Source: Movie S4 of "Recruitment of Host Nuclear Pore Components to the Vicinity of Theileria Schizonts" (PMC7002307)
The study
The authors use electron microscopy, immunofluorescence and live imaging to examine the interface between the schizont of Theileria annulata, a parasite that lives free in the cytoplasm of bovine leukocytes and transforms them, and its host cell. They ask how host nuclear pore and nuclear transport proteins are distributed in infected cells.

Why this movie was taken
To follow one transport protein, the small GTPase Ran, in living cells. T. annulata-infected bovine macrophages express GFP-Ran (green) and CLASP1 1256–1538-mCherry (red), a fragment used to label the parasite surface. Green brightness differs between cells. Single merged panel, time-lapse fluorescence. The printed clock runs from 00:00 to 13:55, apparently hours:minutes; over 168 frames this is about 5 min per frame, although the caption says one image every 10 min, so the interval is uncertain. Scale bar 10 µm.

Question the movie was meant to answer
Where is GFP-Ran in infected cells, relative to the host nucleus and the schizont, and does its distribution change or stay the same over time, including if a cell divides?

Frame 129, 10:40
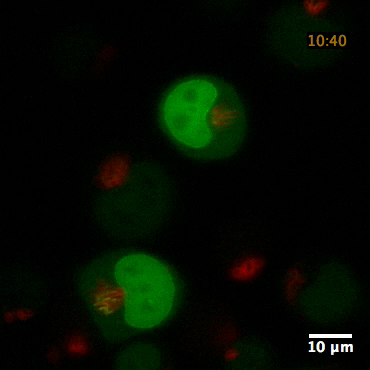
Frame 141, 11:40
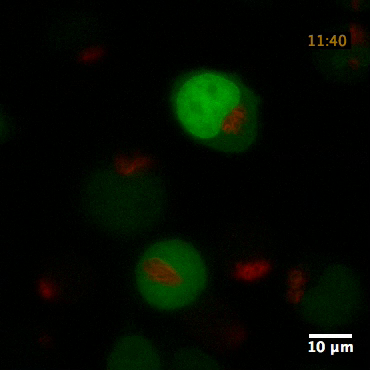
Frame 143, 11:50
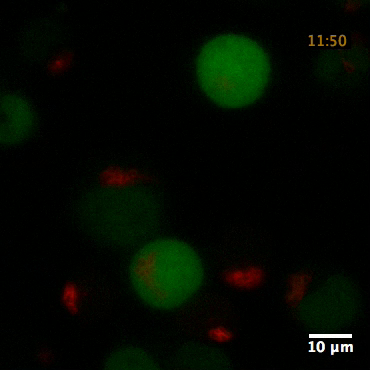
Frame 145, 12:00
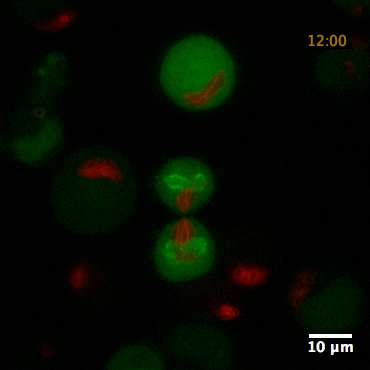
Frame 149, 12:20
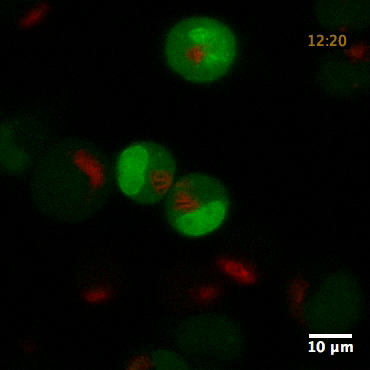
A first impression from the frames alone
Ran leaves the schizont before the host nucleus releases its own Ran. Seen: the left-hand schizont loses its Ran strands by 11:25, while the shrunken nucleus is still Ran-rich and the cytosol dim; the envelope opens by 11:30. The right-hand schizont has Ran at 11:30. At 11:40 it is well focused, with crisp mCherry loops and no Ran, while its nucleus is still full; Ran floods out at 11:45. Cytosolic masking and loss of focus therefore explain the second case poorly. Inference: the parasite-side binding sites are dismantled by an early mitotic signal, not by collapse of the nuclear Ran gradient. This would suit host pore-type membranes (annulate lamellae) disassembled by mitotic kinases, but kinase action on the parasite surface is also possible.

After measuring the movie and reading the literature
Parasite loses Ran just before host nucleus opens
In both brightly labelled infected cells that divide in this movie (2 of 2), the host transport protein Ran disappears from around the Theileria parasite one movie frame (nominally 5 minutes) before the host nucleus spills its own Ran, so bulk emptying of the nucleus is unlikely to be what removes it.

What could not be tested comes first: there is no z-stack, tagged nucleoporin or kinase reporter here, and Movie S3 shows only mitotic exit. The order of events is seen; its cause is not.

During interphase GFP-Ran fills the host nucleus and also forms strands between the lobes of the Theileria schizont. The first reader claimed that these strands vanish before the nucleus releases its Ran. In 2 of 2 bright dividing cells the pixels agree. On the left the strands are gone at frame 138 and Ran is mixed at 139; on the right they are gone at 141 and the nucleus empties at 142. Parasite green relative to cytosol falls to 0.92 and 0.95, lower than in any of 135 earlier frames of each cell, at every mask setting tried. Nucleus-to-cytosol ratios stay normal and cytosol stays dim, so the strands are not simply masked. Red outlines remain sharp. A third, dim cell agrees at very low signal.

Some measurements cut the other way. The one-frame drops are no larger than the largest interphase drops; only the level reached is exceptional. Texture measured without the parasite mask leaves 1 of 135 earlier right-cell frames as low. The left cell rounds at the key frame, so its imaged plane changed; the right cell did not. The strands also fade over the preceding hour or more, so loss is not a clean switch. The lead is a single frame, under about 10 minutes by the clock or 20 by the caption.

The order argues against bulk emptying of nuclear Ran as the cause. The likelier reading, an inference, is that Ran's binding sites at the parasite are dismantled on entry into mitosis. The source paper places nucleoporins, RanGAP1 and importin beta there and shows nucleoporins and RanGAP1 dispersed in mitosis. Whether membrane, pore or only Ran binding is lost, and through which kinase, is open.

The nearest paper, the group's own review, says these membranes disperse with the dynamics of the nuclear envelope; others call annulate and nuclear pore disassembly almost simultaneous. Nuclear pores are known to shed parts before their barrier fails, and Ran release reports that late step, so a short lead does not contradict them. What is left as new is the order itself, in two cells: a small, unreported detail and a new case of a known kind.

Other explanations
1. Plane change or rotation as the cell rounds (about 15%). For: single wide-field plane; left area and summed green fall at f138; the right cell's strand texture varies strongly from frame to frame and 1 of 135 interphase frames matches its mask-free texture. Against: red sharpness is unchanged or higher; right area and sum are stable; the smallest-nucleus baseline frames keep parasite green (left f77 1.38, right f7 1.64); no interphase frame of either cell reaches the level at any mask setting. Not excluded without z-stacks.
2. Ran or importin unbinds while annulate membranes remain (about 15%). GFP-Ran reports neither membrane nor pore scaffold, so this is not distinguishable here.
3. Kinase action on a parasite-surface receptor (about 7%). For: schizont surface phosphorylation changes with the host cycle. Against: the CLASP1 fragment stays attached; otherwise untested.
4. Nuclear Ran changes drive the loss (about 6%). Against: order, and unchanged nucleus/cytosol ratio. A small leak or nucleotide-state change invisible to GFP-Ran remains possible.
5. Strands hidden by brighter cytosol (about 2%). Against: cytosol is still dim and parasite green falls below it.

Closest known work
Nearest: PMC8096294 (opened), the same group's review: annulate lamellae at the schizont disperse 'with the same dynamics as the host nuclear envelope'. Left as new: that GFP-Ran leaves the schizont one frame before nuclear Ran release, in 2 of 2 bright cells.
PMC7002307 (opened): same movie; Ran, RanGAP1 and nucleoporins at the schizont in interphase, RanGAP1 and nucleoporins dispersed in mitosis; no order at entry.
PMC4671610 (opened): annulate and nuclear pores disassemble 'almost simultaneously' at mitotic onset, and RanGAP1/RanBP2 sit on annulate pores; uninfected cells, no live order against barrier loss in the passages read.
PMC4967450 (opened): both pore types disassemble in Drosophila mitosis, citing Cordes 1996, Onischenko 2005 and Stafstrom 1984, which I did not read.
PMC10355831 (opened): in C. elegans, basket and Y-complex nucleoporins leave before the barrier fails; nuclear pores only.
PMC7265330 (opened): MAD1 released from pores before breakdown; nuclear pores only.
PMC4117643 (opened): schizont surface phosphorylation changes with host cycle; no Ran.
PMC13180977 (opened): annulate lamellae in somatic cells; nothing on this order in the passages read.

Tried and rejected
Bleaching as the cause of strand fading: rejected, since nuclear green stays at 103-110 (left) and rises in the right cell. Red bleed-through: rejected, red persists when green is lost. Repeated or spliced frames: no repeats (smallest successive difference 1.64 against median 2.43). A first segmentation missed pieces of the right schizont and was replaced by a cell-restricted mask, then varied over 9 settings without changing the result. Strands moved outside the red mask: rejected in the left cell (0 of 135 as low), not cleanly in the right (1 of 135). An unusually large one-frame drop: not supported, interphase steps can be as large. The slow fading may include geometry (left parasite area against mean green r = -0.43; right 0.03), so its cause is open. Movie S3 cannot test entry. Searches found no paper timing annulate lamellae loss against Ran release; older non-open papers were not read.

